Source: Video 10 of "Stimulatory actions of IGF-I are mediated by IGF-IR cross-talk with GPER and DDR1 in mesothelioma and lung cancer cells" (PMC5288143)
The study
The authors treat cultured IST-MES1 malignant mesothelioma cells and A549 lung cancer cells with the growth factor IGF-I, and test what the IGF-I receptor (IGF-IR), the G-protein estrogen receptor (GPER) and the collagen receptor DDR1 do in the response.

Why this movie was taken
It is one of a set on cell motility in IST-MES1 cells. Videos 7-12 show cells transfected for 24 h with control shRNA, or shRNA against IGF-IR or GPER, then filmed, apparently with vehicle or IGF-I. There is no caption and no condition label, so which shRNA and treatment this file shows is unsure, and the video number is inferred from file order. Single panel, greyscale transmitted-light images, no fluorescent marker. Images were taken every 10 min for 8 h in a heated chamber (37 °C, 5% CO2); the playback repeats frames. No clock is printed. Scale bar 100 µm.

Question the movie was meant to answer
How much, and in what way, do the cells move over 8 h in this transfection and treatment condition?

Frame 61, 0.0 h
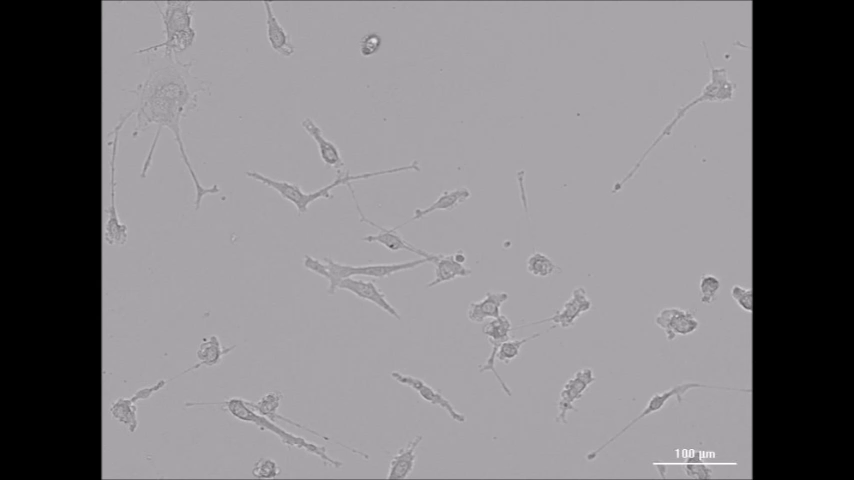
These mesothelioma cells crawl as individuals. In migrating cells generally, actin polymerisation pushes out the front, integrins and collagen receptors grip the substrate, and myosin II contraction pulls the body forward and peels off the rear. IGF-I acting on IGF-IR typically feeds this cycle through PI3K and ERK signalling; in breast cancer cells, silencing the collagen receptor DDR1 reduces IGF-I-stimulated migration (PMC4599258). The film's opening title card reads "IGF-I/ ShIGF-IR", so these cells received IGF-I after shRNA against its main receptor. If motility depends on IGF-IR, IGF-I should add little here, but the knockdown is not visible, and only the control-shRNA films could show the effect.

At the start the cells are sparse, about thirty in view with much open substrate, so most have room to move, though some touch through thin processes. Many are polarised: spindle-shaped bodies carry processes up to about 100 µm or more long, probably trailing tails still anchored at their tips, or exploratory extensions. Others have compact, lobed margins suggesting ruffling or blebbing, and one very large, thinly spread cell is well adhered. A few rounded cells could be dividing, loosely attached or dying. A slender strand lies beyond one rounded cell, perhaps a retraction fibre. Shape suggests the machinery is engaged; only later frames can show speed and direction.

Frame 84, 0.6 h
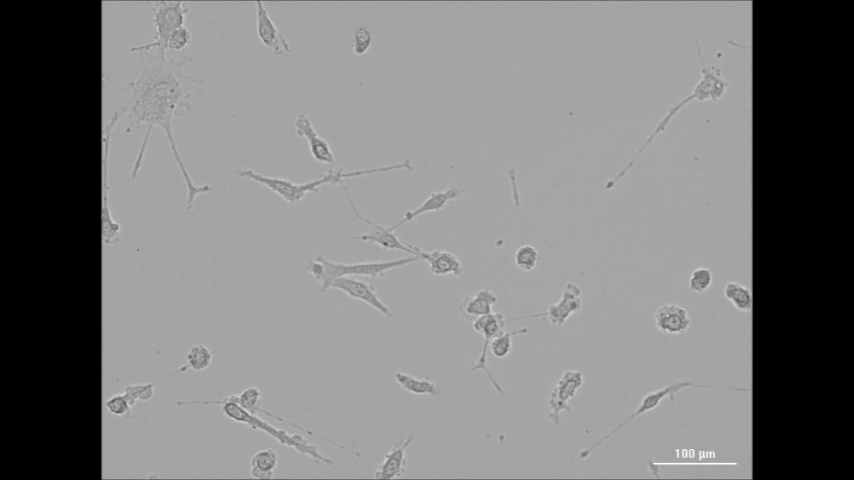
Contraction is outpacing protrusion in many of these cells: they pull in and round up but travel little. The lower-centre spindle cell shortens from about 100 to 60 µm, mostly by reeling in one end. A lobed cell on the right draws in its broad margin and becomes a compact body ringed with blebs, and several smaller cells also round up, some with tails still attached. Myosin II tension, probably Rho/ROCK-driven, would do this where adhesions are weak, while cortical pressure pushes out blebs. Stress from transfer to the stage, or early apoptosis, could look similar; re-spreading would argue against death, and division would not easily explain so many cells at once.

The long bipolar cells and the large spread cell hold their shapes, so their anchors resist the pull. The faint thread linking the slender strand to its rounding cell supports a retraction fibre. The small shift shared by all cells is stage drift, not migration.

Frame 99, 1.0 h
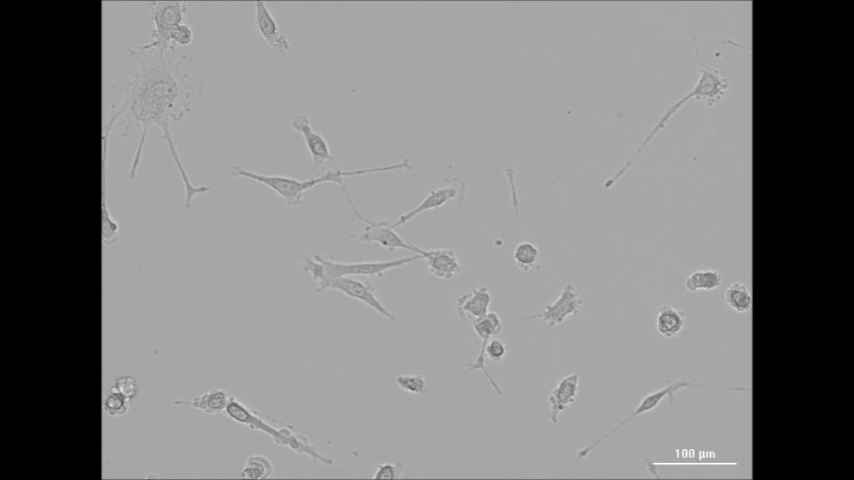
Weak adhesion is now letting tension move whole cells. The rounded cell tethered to the lower-left pair leaves its place between two consecutive images, and two blebbed cells then sit clustered at the tether's other end. It was probably reeled nearly 100 µm by recoil of the stretched tether, far too fast for crawling; alternatively it floated off while its lobed neighbour rounded up. Another rounded cell near the top vanishes in the same step, probably detached.

Beside the lower-left spindle cell, a small cell slides about 40 µm along its own processes toward the far side of its neighbour, some 30 µm of it in the first step and the rest more slowly. Its forward process shortens as the body closes on that anchor, so contraction is probably hauling it.

Rounding continues in a few cells, but a central spindle cell opens a thin fan at one end, probably an actin-driven lamella, so protrusion persists. One round cell at the right becomes two-lobed: blebbing, elongation or early division.

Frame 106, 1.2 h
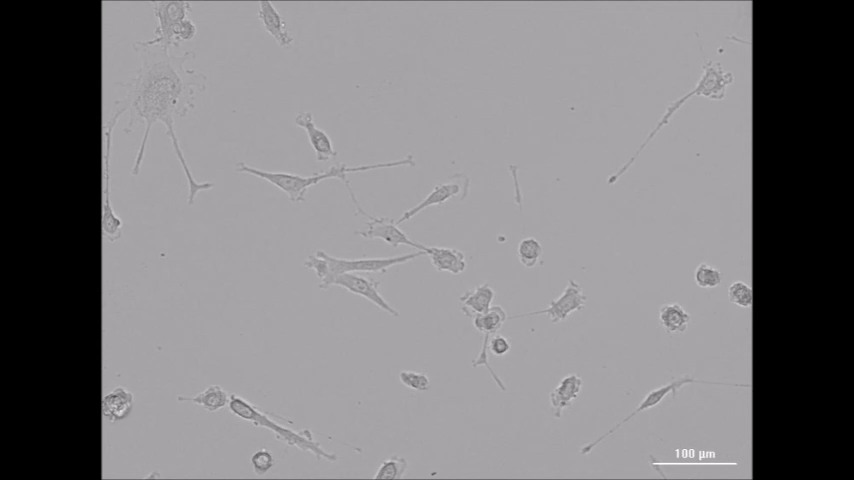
Cortical blebbing now dominates the rounded cells, which churn their surfaces without going anywhere. The two-lobed cell at the right pulls back into a single compact body within 10 minutes, so its second lobe was more likely a bleb or brief elongation than early division. Its neighbour becomes ringed with larger lobes, while the rounded cell below the slender strand swells a pale bulge on one side. At the lower left, one cell loses a broad pale rim and becomes a small sphere. Probably cytoplasmic pressure inflates membrane where it lifts from the cortex, then actin and myosin II rebuild there and retract it. This cycling suggests live, contractile cells, but does not exclude early apoptosis.

The central spindle cell keeps its thin fan, supporting a lamella, yet its body hardly advances. The long bipolar cells also hold position, their anchored ends resisting tension. Over this interval, shape change far exceeds net migration.

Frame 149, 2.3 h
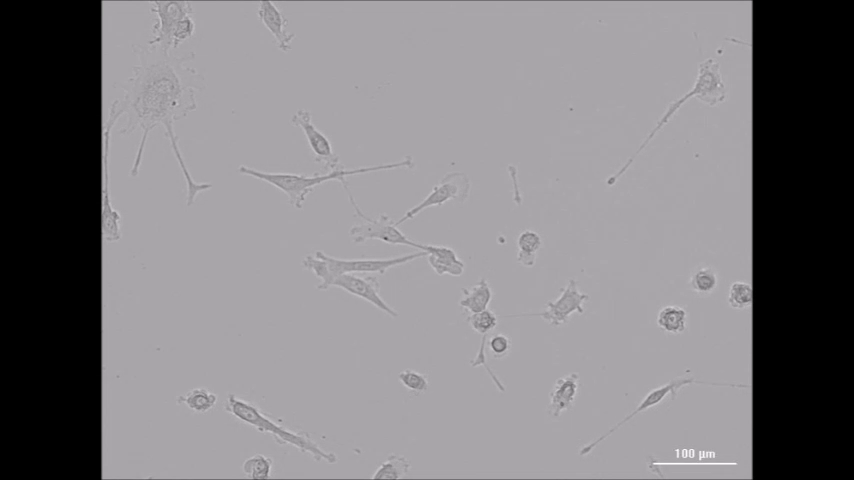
Protrusion is starting to regain ground in a few cells, although contraction still holds many of them round. The central spindle cell's fan widens into a broad, rounded lamella while its tail stays anchored, so actin is probably pushing the front outward before new adhesions can bear the load to pull the body along. The upper-right tailed cell changes from a blebbed outline to a pale, rounded margin from about 1.7 h, its long tail still holding. The neighbour beside the central cell spreads a broader margin at the end away from its partner, and that partner extends larger lobes. The cell above the long bipolar cell sends a short, ruffled extension toward it. These local gains argue against general death, but the rounded cells at the right have not re-spread.

The small cell beside the lower-left spindle cell separates from it and moves about 15 µm toward the fixed tip of its opposite process, which shortens as the body rounds up. Contraction against that anchor is again the likely motor. A blebbing cell at the left edge disappears within 10 minutes, probably by detaching, though it could have slipped out of view. Most other cells stay in place.

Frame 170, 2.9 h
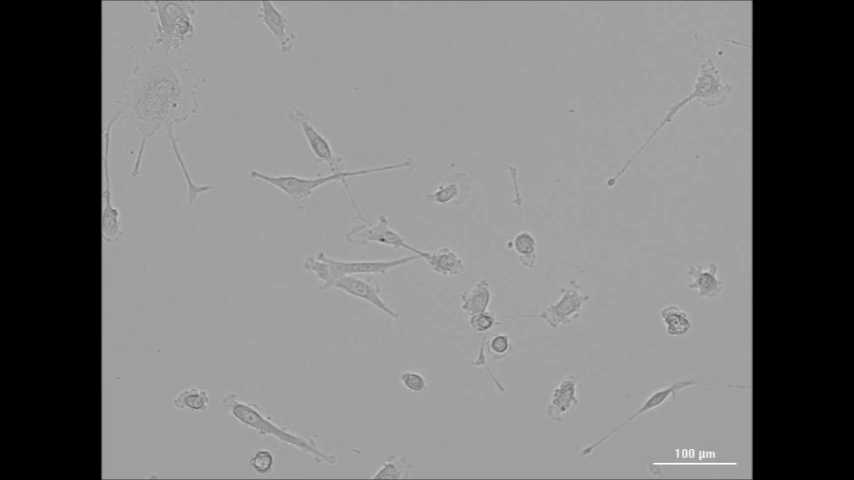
The central spindle cell completes the rear-release half of the crawling cycle. Its anchored tail holds while the lamella stays open, then gives way within about 10 minutes, and the rear recoils roughly 50 µm into a compact body. That speed suggests adhesion failure under stored tension, probably from myosin II. The lamella persists but its edge barely advances, so the recoil changes cell length far more than position.

One of the rounded cells at the right puts out several short, blunt projections that persist and lengthen, as in early, non-polarised re-spreading. This makes it unlikely that this cell was dying. Its blebbing neighbour only pushes a large lobe to one side. The cell at the field's edge is absent from about 2.5 h, but that loss is unreliable, because other copies of the earlier images in this file lack it too.

The long bipolar cell's left tip slips inward about 13 µm late on, so its anchors are not permanent. Near the bottom edge, a lobed cell pulls in its pale margin and becomes a smooth sphere, through contraction or possibly mitotic rounding.

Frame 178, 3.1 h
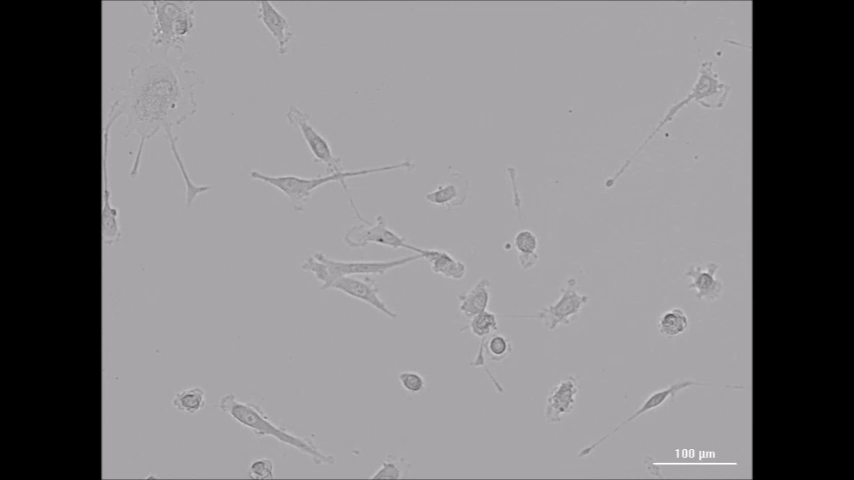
Several of the rounded cells hold or reshape protrusions rather than simply blebbing, though almost none of them travels. The junction cell at the end of the long spindle process replaces its ring of small lobes with one blunt lobe pointing away from the contact. This may be a lamella or a large bleb polarising the cell, while its stalk still holds. In the re-spreading cell at the right, the thin sheet between its projections, already present at 2.9 h, persists, as if actin were building a lamella between early adhesions. The upper-right tailed cell keeps its thin margin opposite its tail; the margin looks sharper here but has been open for some time.

Elsewhere cortical tension still wins. Below the re-spreading cell, its neighbour retracts the large side lobe into a compact body, so that lobe was transient. The smooth sphere near the bottom edge becomes blebbed again and shifts about 10 µm, making mitotic rounding less likely, though dividing cells can bleb too. The long bipolar cells keep their anchors.

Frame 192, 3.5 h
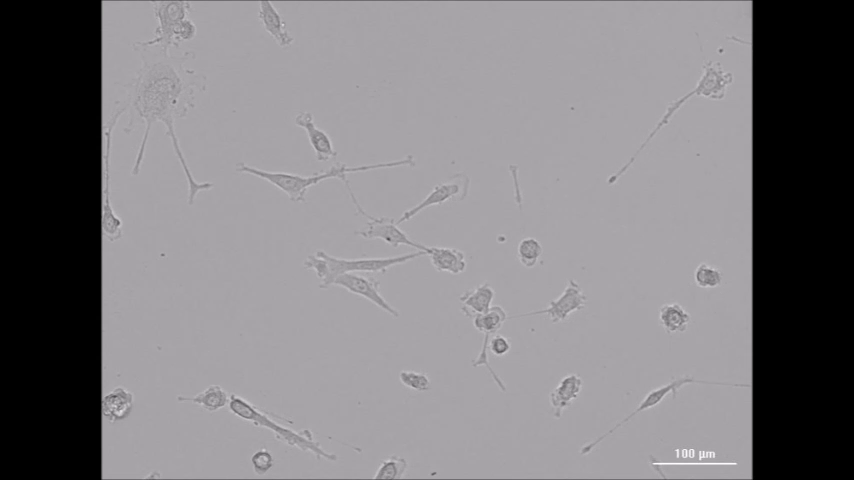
The apparent field-wide retraction is not something the cells did. At about 3.3 h the recording jumps back some 2 h, first to an image from the early contraction phase and then to the same image shown at 1.2 h. The cell at the right without projections, the blebbed upper-right cell, the junction cell's small lobes and the bipolar cell's outstretched left tip are earlier states, so the spreading seen up to 3.1 h was not reversed. Likewise, the central spindle cell has not regrown its tail; this is the tail before it recoiled.

The first image after the jump was not shown before, and its cell shapes place it at about 1.0 h. It catches the small lower-left cell just past its spindle neighbour's head, with a beaded, shortened forward process. This intermediate fits continued hauling against the anchored tip better than a single jump. Two blebbed cells already lie together at the left edge, also matching that time.

The rounded cell at the field's edge is missing from these copies, although it was present at 1.2 h the first time and everything else matches. Its absence is therefore a property of the images, not evidence of detachment.

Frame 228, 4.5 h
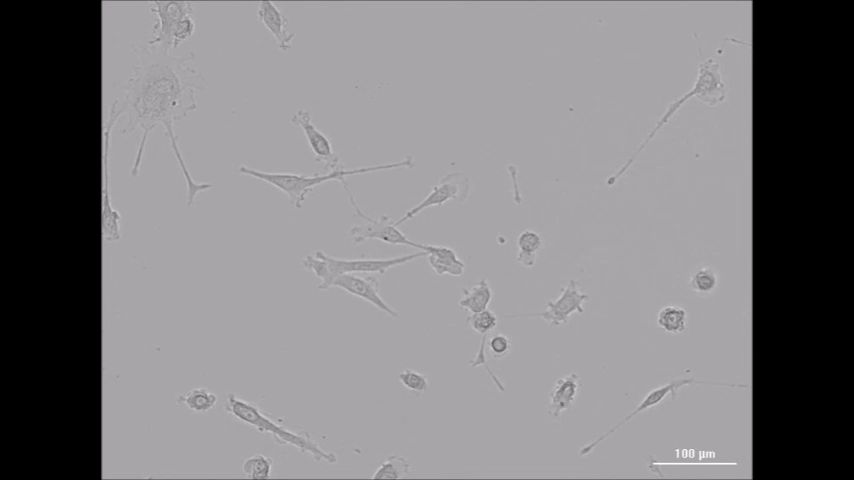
The cells are not recovering a second time: every image in this interval matches one already shown between 1.2 and 2.3 h. The broad margin of the upper-right tailed cell, the central spindle cell's widening lamella, the junction cell's larger lobes and the ruffled front above the long bipolar cell belong to the one early recovery. That recovery followed the contraction of the first hour. It shows that those cells stayed responsive, but it gives no evidence of repeated cycles.

The same holds for displacement. The small lower-left cell's 15 µm draw toward its tail tip, and the loss of the lobed cell at the left edge, are the events already seen by 2.3 h and must not be counted twice. Seen again, the pull is gradual over several images, and the tail is absorbed as the body rounds. That fits active contraction better than sudden recoil.

The order of one change is clearer on this showing. The round cell at the far right first loses its blebs and becomes smooth, before any projection appears, whereas its blebbing neighbour keeps its lobes.

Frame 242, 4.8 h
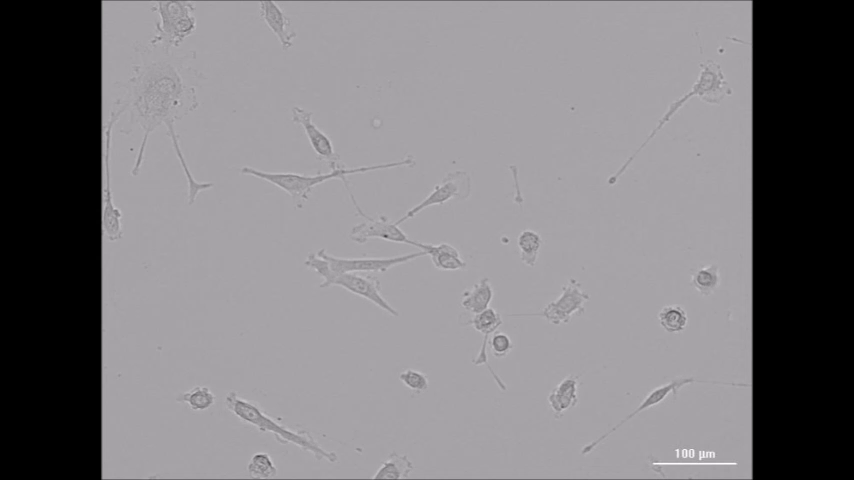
One rounded cell is shifting from pure contraction toward attachment, while net migration stays close to zero. Two images not shown before appear here, and the cell shapes place them just after 2.3 h. In them the smooth round cell at the far right grows a pale, thin margin, first faint and then clearer, before it has distinct projections. This is probably early actin-driven spreading that takes hold as new adhesions form, and it makes mitotic rounding or death unlikely there. Its neighbour pushes out one larger bleb, then takes it back by the next image and returns to a ring of small lobes. That is the cycle expected when the cortex rebuilds under a bleb, so similar cells a few tens of micrometres apart are in different states.

The junction cell merges its lobes into a smoother outline, and the cell left of the lower-right bipolar cell gathers scattered blebs into a broader margin on one side. The central spindle cell keeps its full tail and its lamella, so the tail holds under load through both images. The small lower-left cell barely moves now that most of its tail is absorbed, supporting tail contraction as its motor. The long bipolar cells stay anchored.

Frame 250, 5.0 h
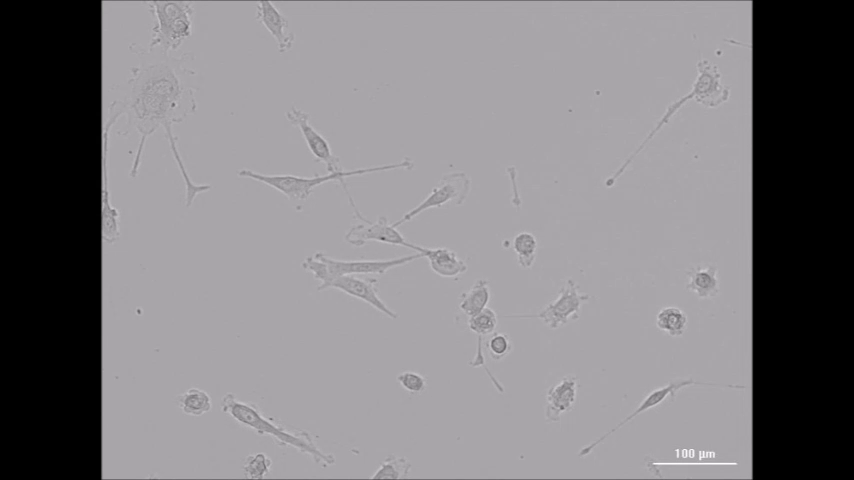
Several of these cells are redirecting their protrusions rather than moving, in an image that repeats the one shown at about 2.5 h. The two images just before it were left out the first time, so the step can now be read more finely. The small cell at the junction with the long spindle cell loses the pale margin on one flank by this image and opens a smooth, rounded one on the opposite side, while its stalk stays attached. Local cortical weakening and pressure-driven blebbing probably explain so quick a switch, although a new actin-driven lamella is possible. Its elongated partner smooths and slightly extends its broad far end, and the central spindle cell keeps its lamella and its anchored tail without its body advancing.

The cell at the far right turns its thin margin into distinct pointed projections, so it spreads from smooth sphere to rim to projections over a few images, while its neighbour keeps blebbing. The small lower-left cell takes in most of its remaining stub and rounds up almost in place. Long tails and bipolar cells hold their anchors, so surface activity still produces little net migration.

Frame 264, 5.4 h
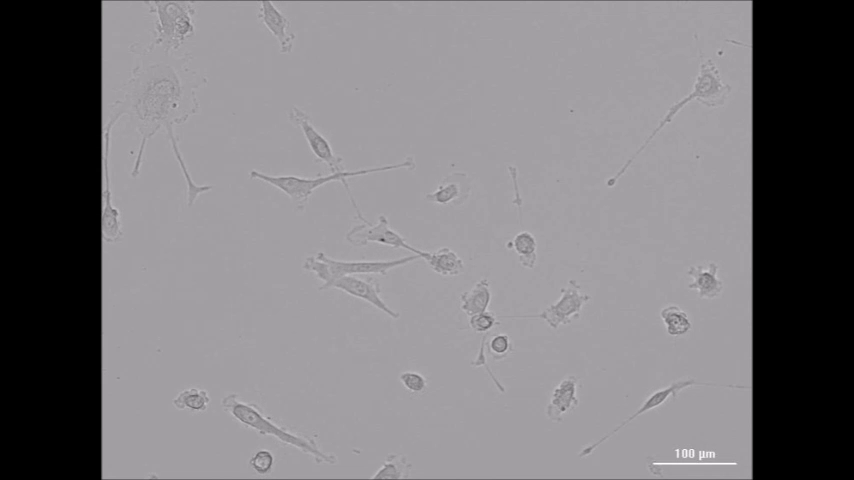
The central spindle cell's rear release is shown again, not repeated: these two images are the ones already seen at about 2.7 and 2.9 h. The tail lets go once and recoils about 50 µm within one step, leaving a compact body behind a lamella that stays open but barely advances. Adhesion failure under myosin II tension remains the likely cause. Including the images added at 4.7–4.8 h, the tail had held through at least three further images after 2.3 h with the lamella already broad. Front spreading and rear release are therefore loosely coupled in this cell, and the release does not turn into forward travel. The inward slip of the upper bipolar cell's left tip, about 13 µm, is also the event of 2.9 h.

Other changes in this stretch likewise belong to that time. The junction cell's smooth margin breaks into small lobes, weakening the case for a stable lamella, and the blebbing cell near the bottom becomes a smooth sphere. The far-right cell's projections grow longer, supporting continued attachment, while its neighbour pushes blebs mainly to one side, and the small lower-left cell extends lobes sideways.

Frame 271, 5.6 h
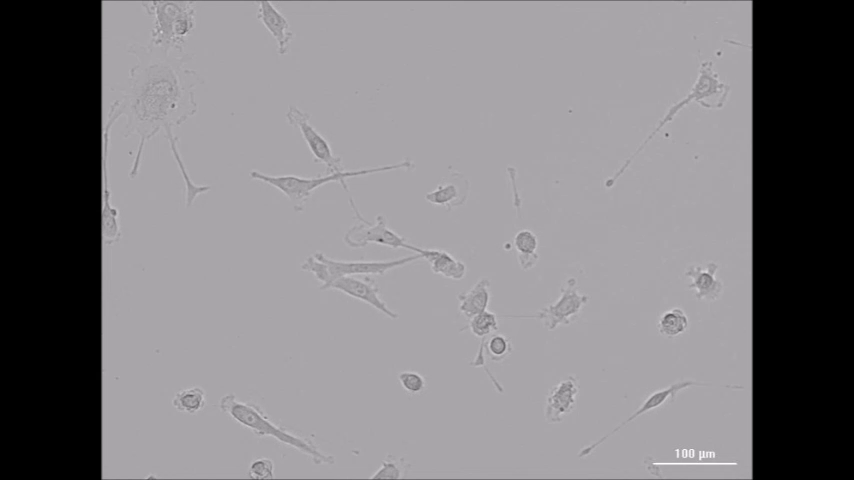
The system shows nothing new here: this image is the one already shown at 3.1 h, so the step from the last note is that same 10-minute step seen twice. The junction cell gathering its small lobes into one larger bulge, the bottom-edge sphere blebbing again and shifting about 10 µm, and the neighbour at the right taking back its one-sided lobes are single events. The junction cell has switched between small lobes and smoother bulges, but fewer times than the playback suggests. Pressure-driven blebs that merge and are pulled back remain a more likely reading than a maturing lamella.

The upper-right tailed cell keeps its clear-rimmed margin opposite its tail, and the anchored tail keeps the body in place. The spreading cell at the far right keeps its projections, and the central spindle cell's lamella persists without advancing, so front activity still yields little net migration.

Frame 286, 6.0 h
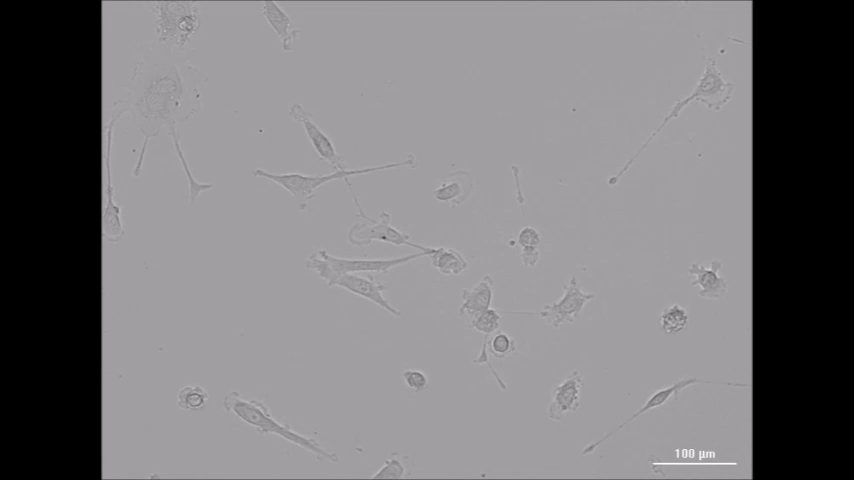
The recording now moves beyond the state shown at 3.1 h, and the attached cells keep remodelling their edges while barely moving. The rounded cell at the bottom edge, which had been switching between smooth and blebbed, pushes out large lobes all round at 5.8 h and is gone by 6.0 h. It probably detached, although it could have slipped just out of view; a lobed cell showing briefly further along that edge may also have been loose.

The junction cell breaks its bulge into small lobes and then forms one rounded margin again, another turn of the bleb cycle. The blebbing cell at the right becomes evenly studded with small lobes, so its cortex has lost any one-sidedness, while its far-right neighbour keeps its projections and a thin sheet between them. The rounded cell below the slender strand holds its bulge across a clearer neck on the side away from the strand, its body now about 25 µm nearer the strand than at the start, so this cell has been creeping toward it. The upper-right tailed cell keeps its broad margin, probably supported by actin, with its tail still anchored, and the bipolar cells hold.

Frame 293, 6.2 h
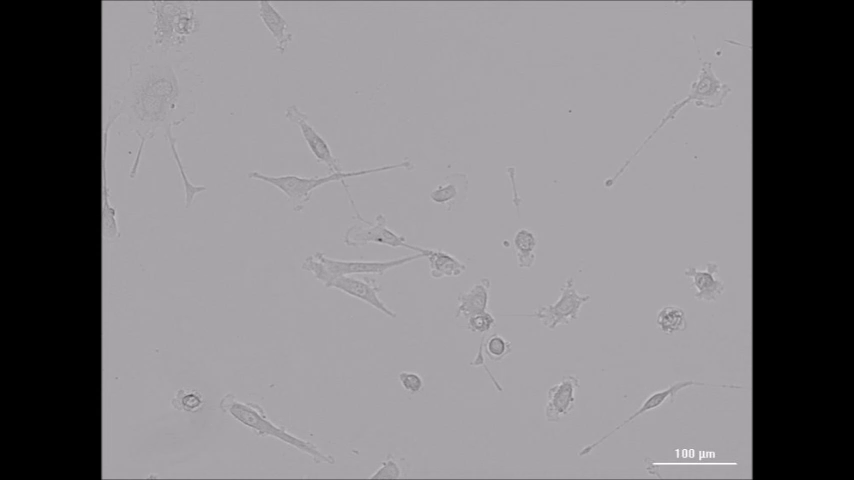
Cortical activity continues to change cell shape without moving the cells, and neighbouring cells do not change together. The evenly studded blebbing cell at the right replaces its many small lobes with fewer, larger ones inside a rounder outline. Pressure probably inflates neighbouring blebs until they merge or crowd, before the actomyosin cortex rebuilds beneath them. The junction cell goes the other way, breaking its rounded margin into small lobes again, and the blebbed partner of the two-cell pair draws in to a compact body while still touching its neighbour.

Other cells push outward. The cell left of the lower-right bipolar cell surrounds its body with a broader, pale, lobed margin, and the multi-pointed cell joined to the pair by a thin thread widens the end facing that thread. Both could be early lamellae or flat blebs. The small lower-left cell extends side lobes again. The far-right cell keeps its projections and the long tails hold, so anchorage persists; the small common shift is drift, not migration.

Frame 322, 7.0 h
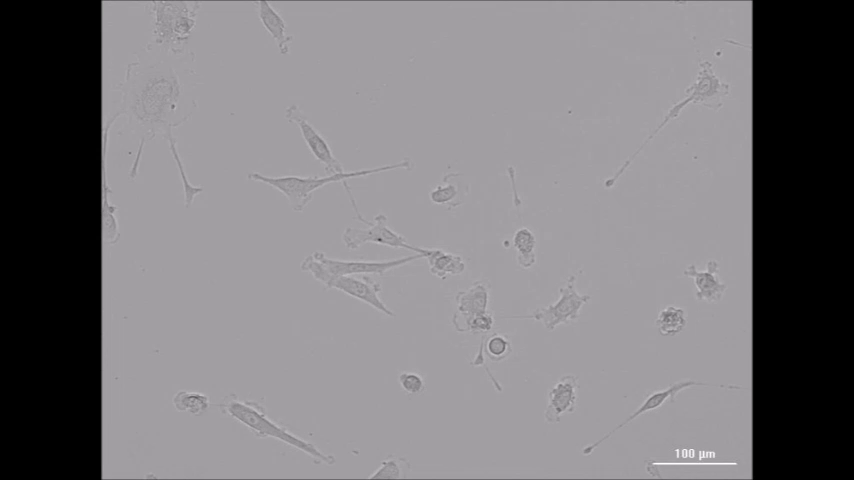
The small lower-left cell starts to polarise again, toward the spindle neighbour it pulled away from early in the recording, between 1.2 and 2.3 h. It is still compact at 6.5 h, elongates along that axis by 6.8 h, and by 7.0 h a thin thread spans the gap of about 20 µm. The thread may be a new actin-rich process or an old retraction fibre pulled taut into view. The body has barely moved, so this is reorientation, not yet migration.

Bleb cycling continues elsewhere. The junction cell gathers into one smooth bulge at 6.5 h and is lobed again by 6.8 h, while the blebbing cell at the right passes from many small lobes to fewer larger ones and back, consistent with repeated cortical breakage and repair. The two-cell pair opens a smooth, pale margin beside the compact partner from 6.8 h, possibly a lamella. The far-right cell's projections, the long tails and the bipolar cells hold, so anchorage still limits travel.

